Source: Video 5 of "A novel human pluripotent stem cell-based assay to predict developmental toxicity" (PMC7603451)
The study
The authors grow human induced pluripotent stem cells as 3D embryoid bodies (EBs), one per well of conical-bottom 96-well plates, and differentiate them towards cardiomyocytes. They add test chemicals during differentiation and score contraction and EB size at the end.

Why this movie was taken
It is the control for a companion movie of an EB exposed to 1.3 µM epoxiconazole. The control received no test compound, probably only vehicle (0.1% DMSO). The line is probably IMR90-1 or IMR90-4; the paper does not say which. It is a single-panel light microscopy view with no fluorescent marker, presumably on the scoring day (day 7). No clock is printed and the frame interval is not stated. The label of the red scale bar (bottom right) is not legible.

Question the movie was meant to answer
Does a control EB move, over how much of its area, and with what rhythm?

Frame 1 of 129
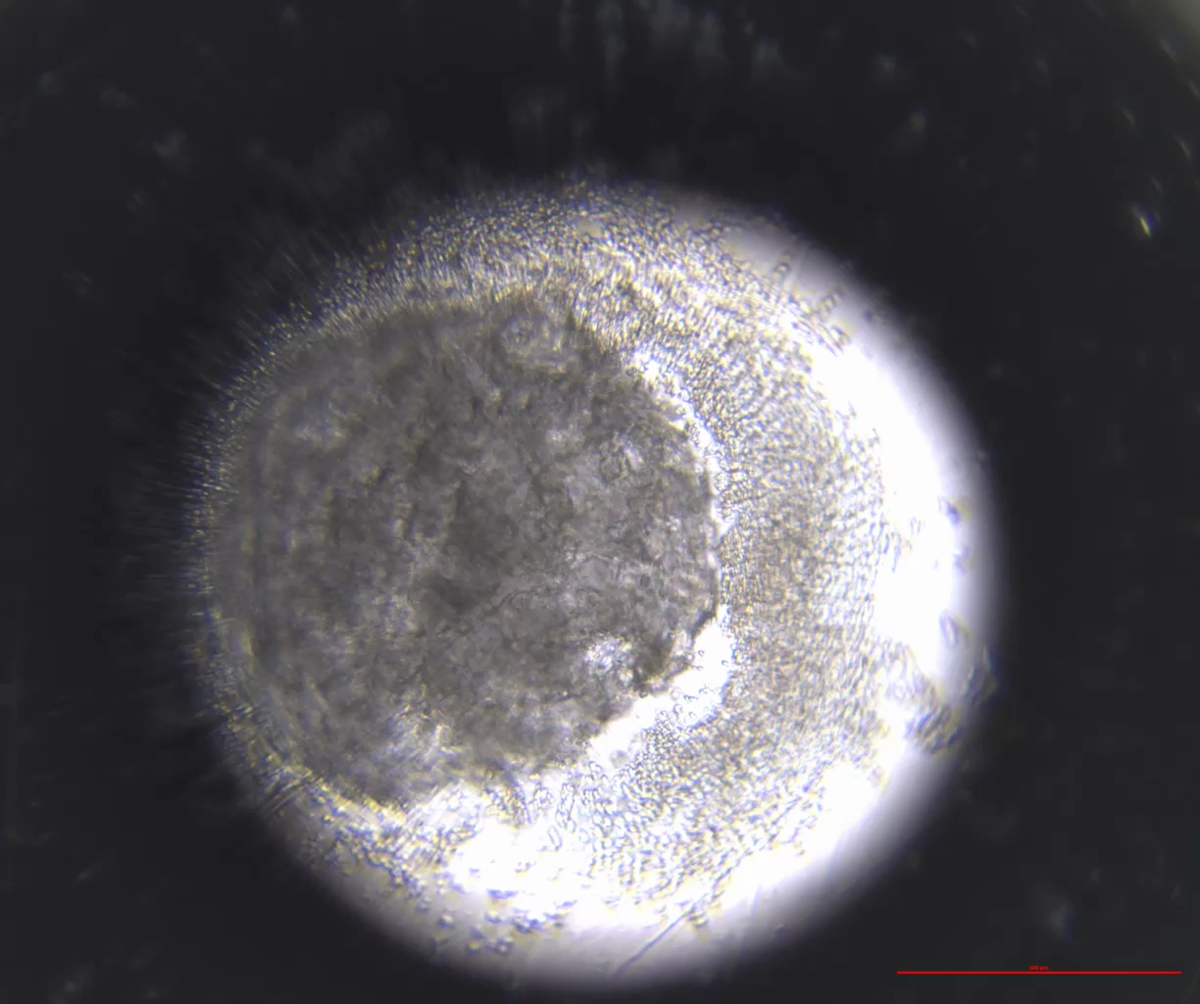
The embryoid body is a ball of human cells descended from induced pluripotent stem cells and steered through mesoderm towards heart muscle, a route that in most such protocols depends on timed Wnt activation and then inhibition. By about day 7, cultures like this usually contain immature cardiomyocytes mixed with non-muscle cells. Such cardiomyocytes typically depolarise spontaneously; calcium enters and is released from internal stores, sarcomeres shorten, and gap junctions pass the excitation on, so coupled cells pull together and drag passive neighbours along. Beating therefore reports that specification, sarcomere assembly and electrical coupling have all succeeded, which is why a teratogen can be scored by its loss. This untreated control sets the baseline: whether the tissue beats, how widely and how regularly.

Here the cells hold together as one compact aggregate, resting off-centre in the conical well. Its thick interior blocks most of the transmitted light, while brighter patches near the lower margin are probably thinner or looser tissue, or small cavities. The uneven, lobed edge suggests that growth or compaction differed around the body. The granular surround is probably mostly well surface, not outgrowing cells. A single unlabelled frame cannot identify cardiomyocytes or show whether they are contracted or relaxed; movement must reveal that.

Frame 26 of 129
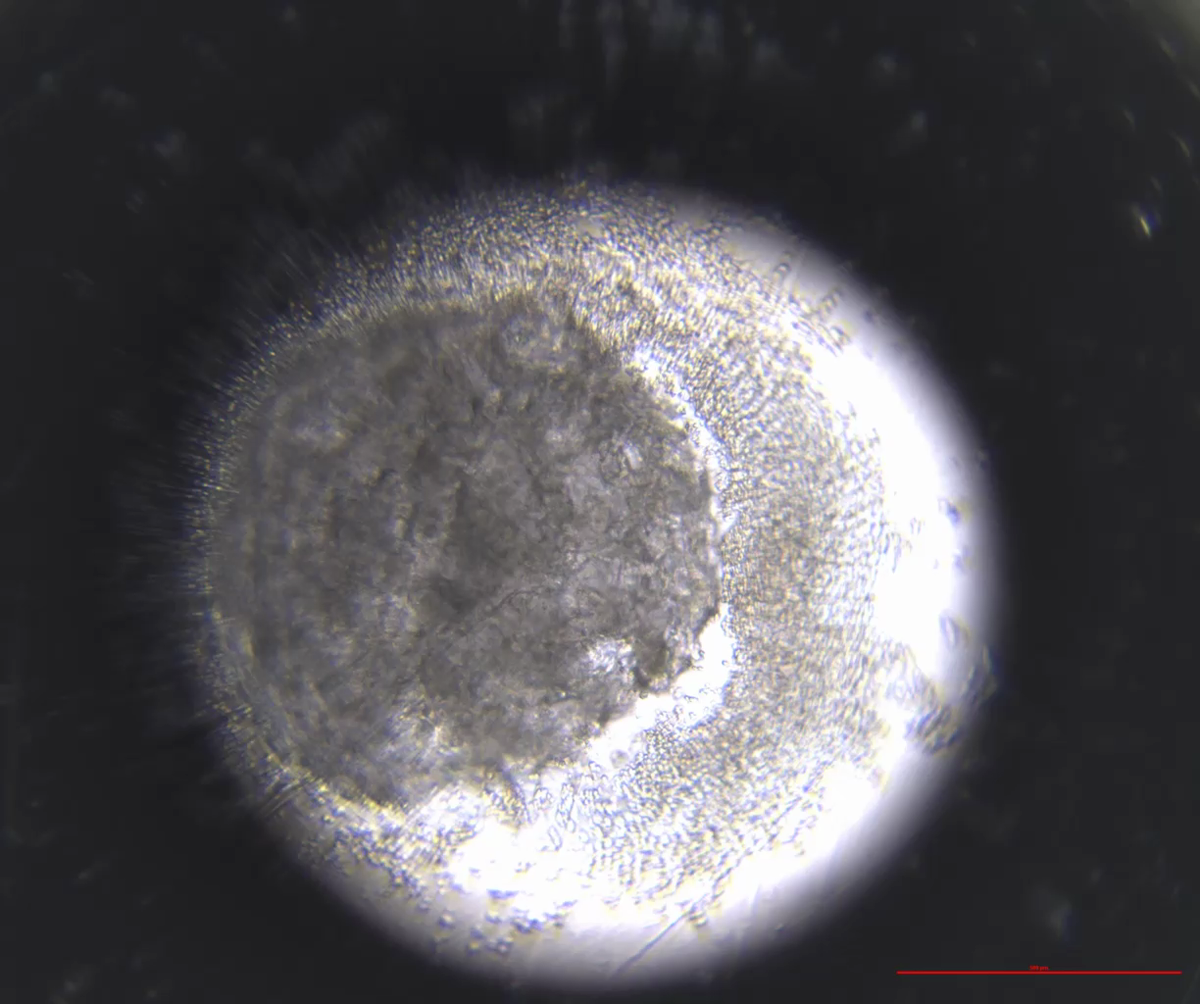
The embryoid body is finishing a beat that began before the recording, and then rests. Over the first four or five frames the free margin facing the open well eases back outward, and the dark cleft and the bright patch near the lower margin, which start displaced toward the interior, return with it. The movement is largest in the first step and fades quickly, so it looks like recoil from a contraction and not like growth or migration. After about frame 8 the tissue is nearly still up to frame 26. The slight change of texture at the last moment also affects the empty periphery and moves nothing, so it is an image refresh and not a twitch.

The simplest explanation is that coupled cardiomyocytes have just shortened and are losing tension as calcium is removed, while stretched non-muscle neighbours and matrix push the tissue back. The whole return is well under one per cent of the body's width, so the shortening is either weak or resisted by stiff passive tissue. Motion does not map the muscle itself, because passive cells are dragged along. A quiet spell of nearly 20 frames gives a first sense that rest is much longer than contraction.

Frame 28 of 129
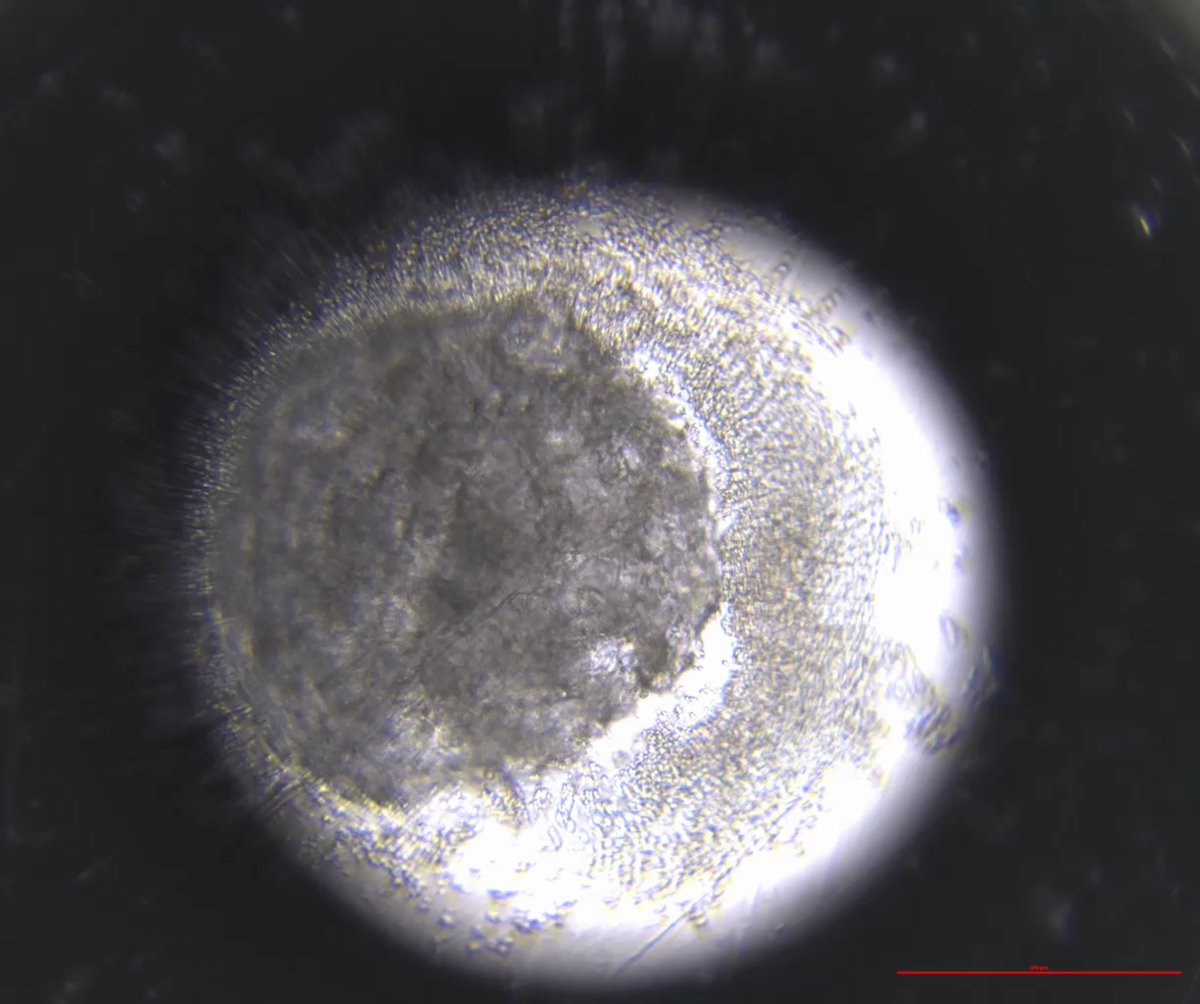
The embryoid body starts to contract. A first trace appears at frame 27, in the upper part of the free margin beside the ring-like structure. One frame later that stretch of margin draws inward, and the tissue near the upper edge moves toward it. The middle of the free margin slides along the edge toward the ring and bulges slightly outward, while the cleft and the bright patch near the lower margin are dragged outward. The lower tissue on the well-wall side has hardly moved.

Tissue therefore gathers toward a region just inside the upper free margin, as expected if cardiomyocytes there shorten first and stretch neighbours that are not yet contracting. The outward bulge of the neighbouring margin would then be passive. An early pull in one place could mark where excitation starts, or simply where the tissue is softest. The central seam moves with its surroundings, without a clear gain in contrast, so it need not be a special fold. The change is far too abrupt for cell crawling or growth, although the unstated frame interval prevents a true speed.

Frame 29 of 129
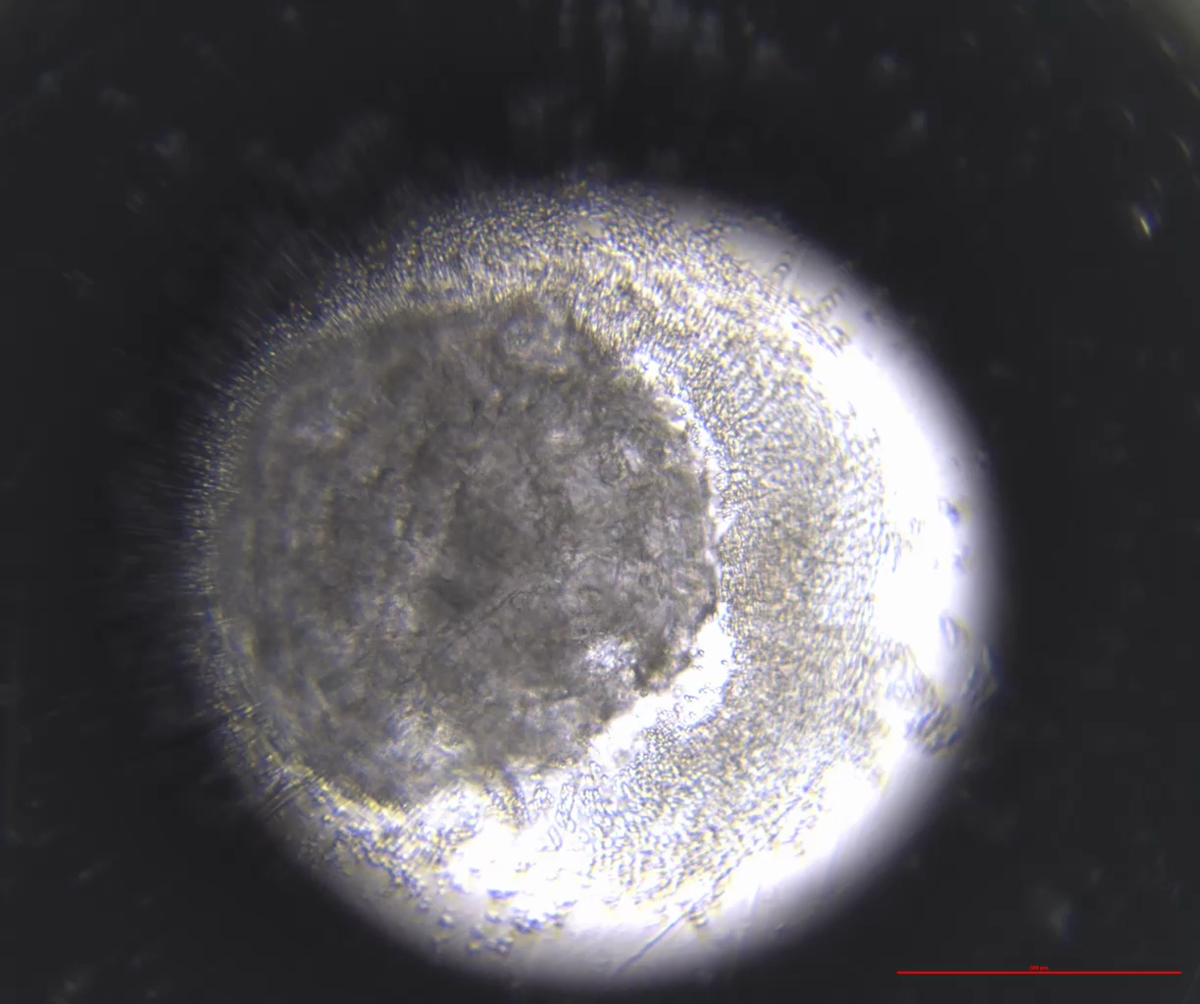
The contraction spreads across the embryoid body. Within one frame the middle of the free margin, which had bulged outward, reverses and draws inward. The bright patch and the cleft also reverse and move toward the interior. The lower tissue against the well wall now joins, sliding toward the open side by roughly half a per cent of the body's width, so the beat is not confined to the open half. The upper margin beside the ring-like structure, which pulled first, has already begun to give some of its inward movement back.

A pull that starts in one region and reaches the far side about a frame later fits excitation passing between coupled cardiomyocytes, probably through gap junctions. Mechanical delay would look similar, because tissue stretched by an early contraction can be dragged late without firing. Scratches and the more distant well surface stay put, so the stage did not move. Granules nearest the margin follow it slightly, less with distance, perhaps because loose matrix or debris is tugged, or because the moving tissue bends the light.

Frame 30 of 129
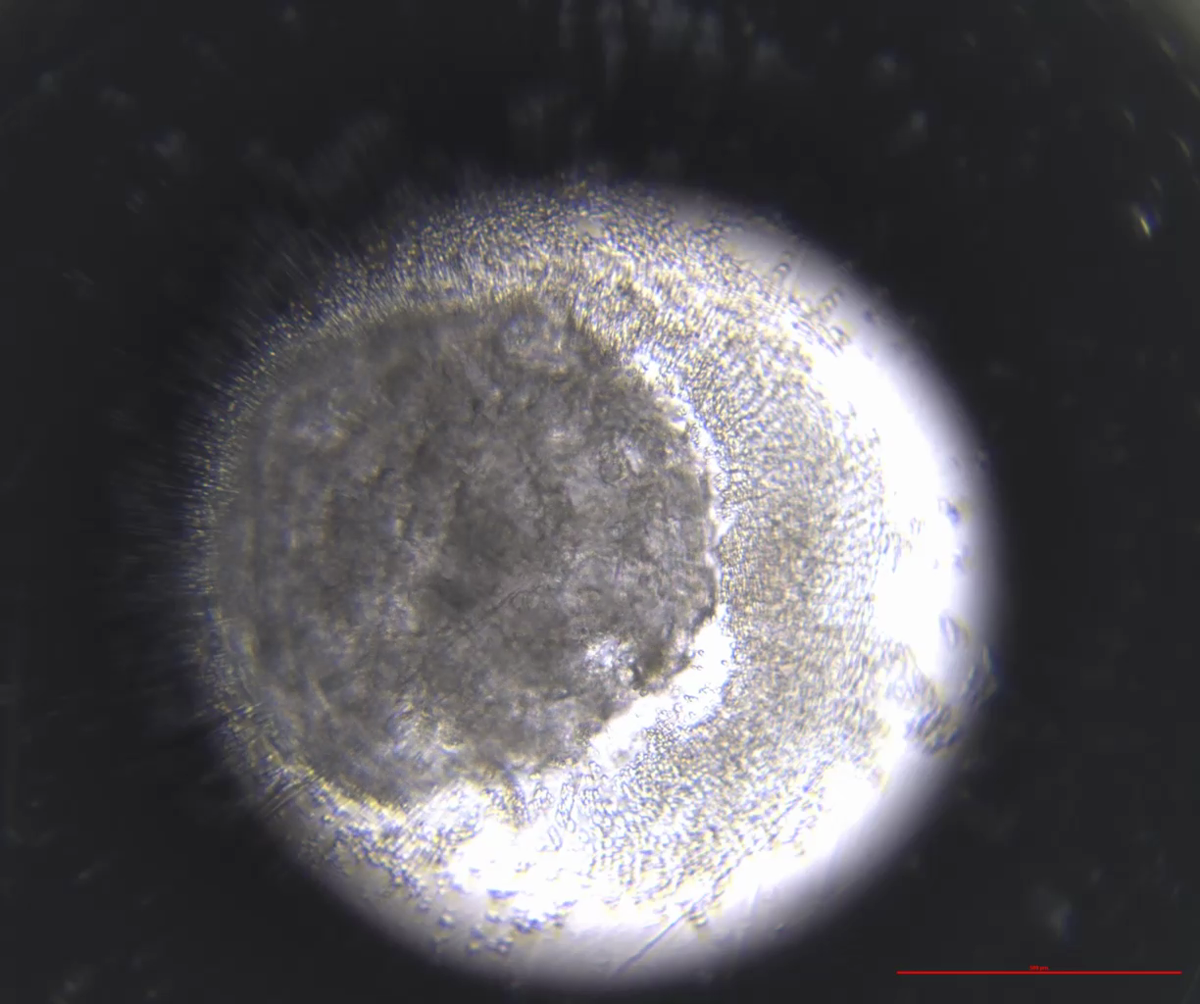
The embryoid body is at or very close to peak shortening. The middle of the free margin draws further inward while sliding along the edge, the bright patch and cleft move deeper toward the interior, and the lower tissue on the well-wall side makes the largest excursion of all, close to one per cent of the body's width. Tissue from both sides now converges on a region just inside the free margin. Almost the whole visible body is displaced from its resting position, by small amounts in the centre and larger ones around the rim.

This is what would be expected if cardiomyocytes in most regions were active together, with the early pull near the ring-like structure now balanced by later shortening elsewhere. Broad movement still need not mean that muscle is widespread, since passive cells and matrix are carried along. The large excursion by the lower wall-side tissue shows that contact with the wall does not hold that region still. The whole rise from the first trace took only about three frames.

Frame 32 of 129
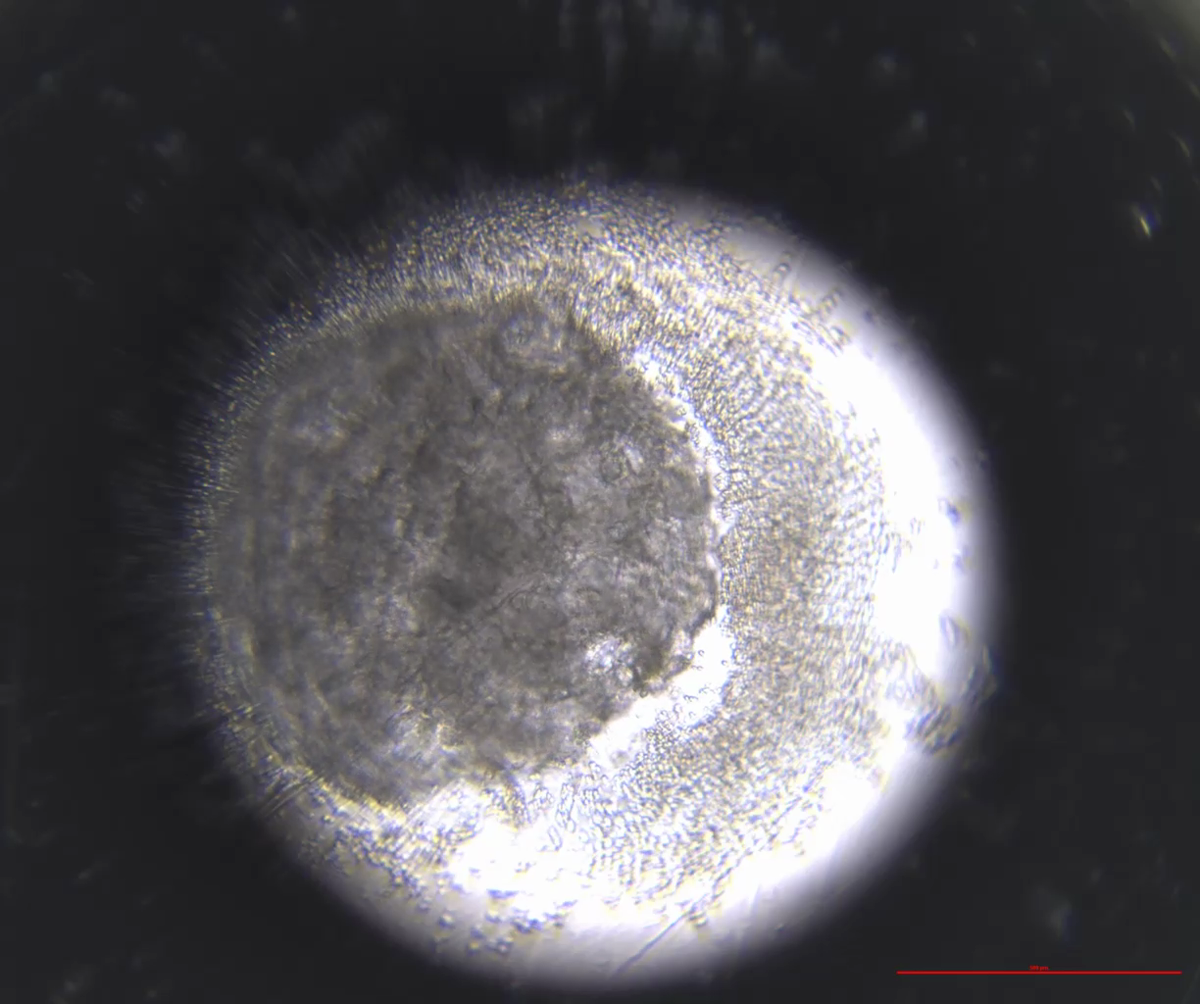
The embryoid body passes from its peak into relaxation, and does so unevenly. Displacement hardly changes in the first step and then falls by about a quarter in the second. The lower tissue on the well-wall side moves back first, and the ring-like structure begins to return. The middle of the free margin stays drawn in and only slides further along its edge. The well-wall half thus takes part in relaxation as it did in shortening.

In cardiomyocytes generally, relaxation follows when calcium is pumped back into stores and out of the cell, so cross-bridges detach. Stretched non-muscle neighbours and matrix then help the tissue spring back. A margin that lags behind the lower tissue could contain cells that fired later or hold calcium longer, or it could be kept inward by neighbours that are still pulling it. The near-plateau at the top of the beat suggests that the regions overlap in their active phase for only a frame or two before tension starts to fall.

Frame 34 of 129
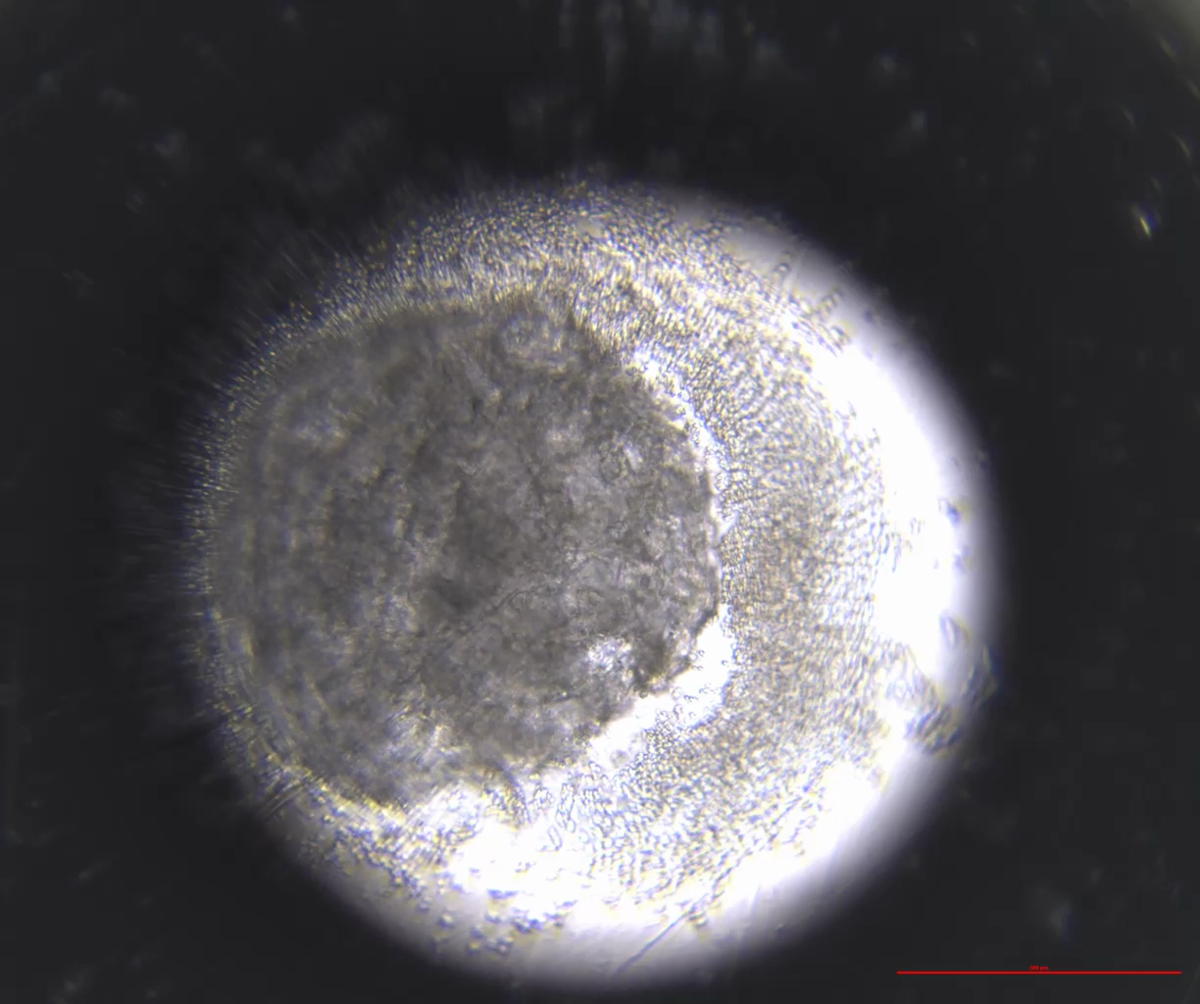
The embryoid body goes through the main part of its recoil. The middle of the free margin, which had stayed inward, now eases outward and loses more than half of its displacement. The bright patch and the cleft near the lower margin move back by a similar share, and the lower tissue on the well-wall side continues its return. Relaxation is therefore general at this stage and not limited to the free edge.

Falling calcium would let the cardiomyocytes lengthen while stretched neighbours and matrix restore the shape. The recoil retraces most of the contraction's path in reverse, which is what an elastic body does when tension is released, and it strengthens the reading of the earlier pull as active shortening. Relaxation is fairly quick: about two-thirds of the peak displacement has gone four frames after the peak, compared with about three frames for the rise. A small residual remains, so the tissue is not yet back at its resting position.

